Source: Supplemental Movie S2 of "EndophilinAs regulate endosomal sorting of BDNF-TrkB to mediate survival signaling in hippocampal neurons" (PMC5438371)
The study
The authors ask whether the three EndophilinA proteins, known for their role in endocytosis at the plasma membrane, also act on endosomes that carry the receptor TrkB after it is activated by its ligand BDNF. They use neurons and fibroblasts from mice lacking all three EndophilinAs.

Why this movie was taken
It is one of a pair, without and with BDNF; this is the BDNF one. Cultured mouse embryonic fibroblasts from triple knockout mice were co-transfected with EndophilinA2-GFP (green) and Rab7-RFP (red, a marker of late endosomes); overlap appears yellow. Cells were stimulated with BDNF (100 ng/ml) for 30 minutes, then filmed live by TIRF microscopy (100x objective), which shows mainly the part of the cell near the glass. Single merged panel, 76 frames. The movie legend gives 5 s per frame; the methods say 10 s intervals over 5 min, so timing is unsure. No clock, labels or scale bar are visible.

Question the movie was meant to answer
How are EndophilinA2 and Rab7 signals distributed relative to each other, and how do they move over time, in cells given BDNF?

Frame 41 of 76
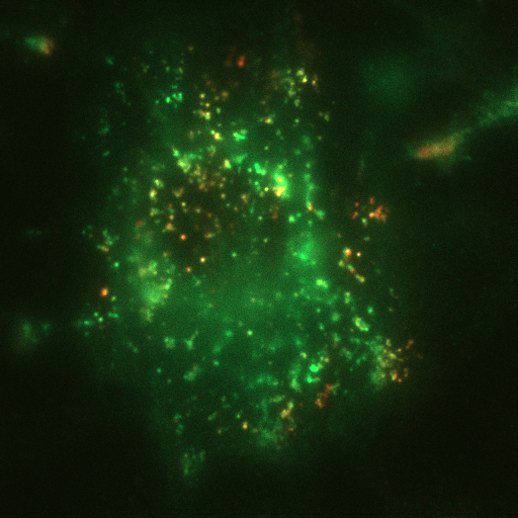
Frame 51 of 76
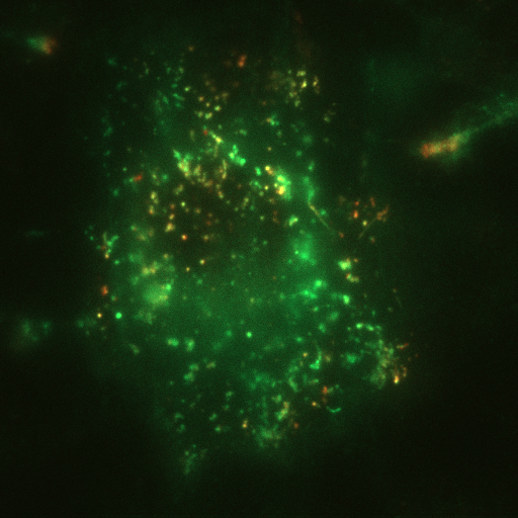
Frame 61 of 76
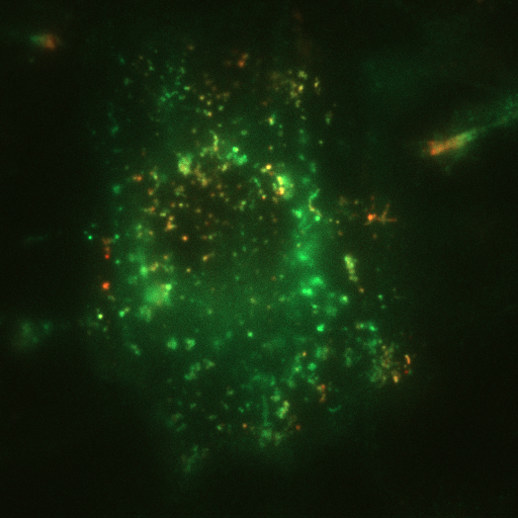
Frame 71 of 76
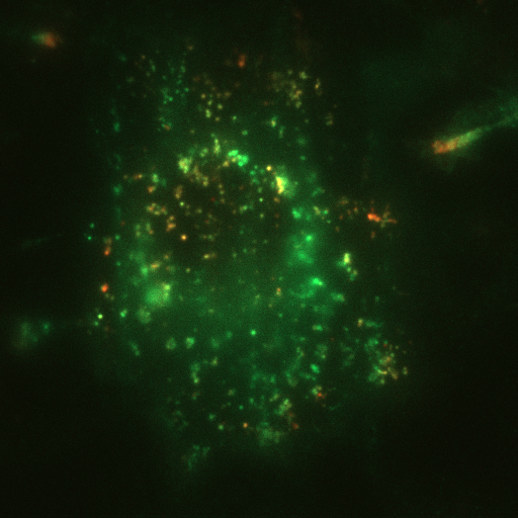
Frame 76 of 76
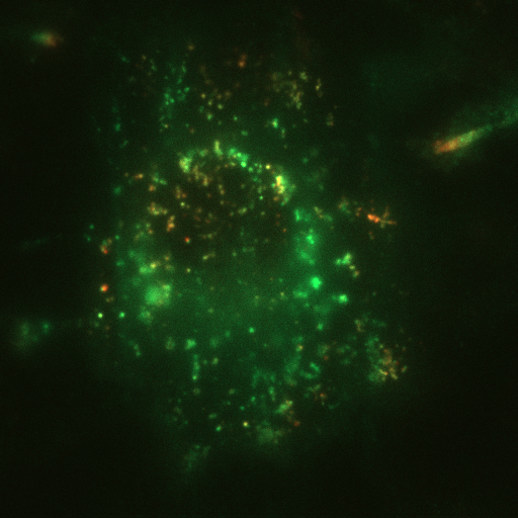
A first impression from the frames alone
A tubule carrying both EndophilinA2 and Rab7 grows, recoils, hooks and breaks up. Seen: a thin link leaves EndophilinA2-rich membrane, gains Rab7 along its shaft and is longest at about frame 51. It is much shorter by frame 52, bends into a hook around frames 56-63, and is reduced to separate puncta and a stub by frames 67-71. Both signals follow the shaft through these changes, which is stronger evidence for one shared membrane than overlap of round spots. Established: endophilin BAR domains bind and shape tubules, and its SH3 domain recruits dynamin. Inference: EndophilinA2 may take part in drawing out or cutting tubules on a late endosomal compartment, outside its usual plasma-membrane role. The sudden recoil followed by breakup of the stalk would fit loss of motor pull, then scission.

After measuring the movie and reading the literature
Two-protein endosomal tube extends, shortens, then separates
In one cell, one thin tube carrying both EndophilinA2 and Rab7 lengthens, appears to shorten within one frame and later separates; the paper already reports such tubes, and a neighbouring tube in this same movie is its Figure 5A.

What could not be tested comes first. The claim that EndophilinA2 pulls or cuts this tube needs faster simultaneous imaging in depth, labelled dynamin, microtubule disruption and endophilin-free cells. None is in these files. The snap-back itself is also weaker in numbers than it looks by eye.

Late endosomes often send out thin tubes that are pulled, withdrawn or cut. Here one tube, in one BDNF-treated fibroblast, carries both EndophilinA2 and the late-endosome marker Rab7. Both channels show a slender shaft leaving a Rab7-bright knot. Their ridge maps correlate at 0.64-0.95, against at most 0.20 when displaced, and registration and bleed-through checks pass.

By eye the shaft is longest at frame 51 and much shorter at frame 52. The line measure agrees in direction, but its angle swung towards a side vesicle. Fixed-region distal signal shows no clear loss, Rab7 line length peaks at frame 48, ridge reach is inconsistent, and automatic tip tracking shows no snap-back but fails to follow the visible shaft.

Several details differ from the first description. Rab7 is on the link from frame 38; a Rab7-bright knot slides in at 39-43. The hook is partly a separate EndophilinA2-rich vesicle. The visible gap, frames 66-68, opens above the knot, between a Rab7-poor stem and the Rab7-rich piece.

The best account is ordinary tubulation of a late endosome bearing over-expressed EndophilinA2, with withdrawal and later separation, about 55%. Two touching organelles that detach, about 25%, fit the abrupt colour change at the knot. Loss of the far shaft from the TIRF layer, about 15%, is not excluded. One membrane, motor pull and scission are inference.

Snap-back with separation was found in 0 of 5 other movies, sampled sparsely. S4 has one thinning Lamp1 neck. S2 has a second dual-labelled tubule.

The source paper already reports that EndophilinA2 tubulates Rab7 endosomes with BDNF. By eye, its Fig. 5A is that second tubule, from this same movie, which implies 10 s per frame rather than the legend's 5 s. The Fig. 3 and 4 images were not opened and no calls remain. Breakage of pulled EndophilinA2-coated tubes is known in vitro. What is left is a single further example with an unproven ending.

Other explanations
1. Two touching organelles, about 25%: an EndoA2-rich stem and a Rab7 endosome that slides along it and sends out its own tubule; the later gap is detachment. For: knot slides in at 39-43; red/green 0.17 above, 1.32 at, about 0.5 below the knot; the gap opens there. Against: stem and shaft look continuous for over 20 frames; optical resolution cannot decide.
2. Far shaft leaves the TIRF layer rather than shortening, about 15%. For: single plane. Against: the remaining stub changes shape in the same frame. Not excluded.
3. Bleed-through, misregistration or chance overlap of the whole shaft, about 5% together. Against: contrast ratios, 0-0.1 px offset, displaced controls. Chance overlap does explain part of the 'hook'.
An over-expression effect of EndophilinA2-GFP could underlie any of these and is untested.

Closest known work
Nearest: PMC5438371 (source, opened): same movie, proteins and BDNF; reports A2/Rab7 tubules and their count. Left over: one example of shortening and later separation, not described in the passages read.
PMC5576516 (opened, passages): A2-coated tubes pulled by force or motors break in vitro; cell data concern toxin-labelled endocytic tubes. Same: pulled A2 tube that breaks. Differs: not shown on Rab7 endosomes, and pulling is not shown here.
PMC7725609 (opened, passages): EndophilinA2 needed for fission of plasma-membrane-connected tubular endosomes in MEFs. Differs: plasma membrane, not late endosomes.
Abstract only: PMC5412567 (spastin-IST1 endosomal tubule fission), PMC10203878 and PMC11188082 (late endosome/lysosome tubules and motors), PMC5663480 (excess endophilin inhibits dynamin fission).

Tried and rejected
Bleed-through and channel shift: rejected. 'Gains Rab7 later': rejected, red present at frame 38. Hook as purely a bent shaft: rejected in part. Line length and 26 px contrast: kept with a warning, since the fitted angle changed. Ridge reach: inconsistent. Auto-tracked tip: unstable, not used; its Rab7 length is 10.5 px at frame 51 and 13.0 at 52, EndoA2 11.5 and 12.0, so it shows no snap-back. It also misses the shaft visible at frame 51, so by itself it is not a valid negative. Tubule census: not specific. Small dual-labelled dots below the stub at 53-58 could be a cut tip; at 10 s steps they cannot be linked to it.

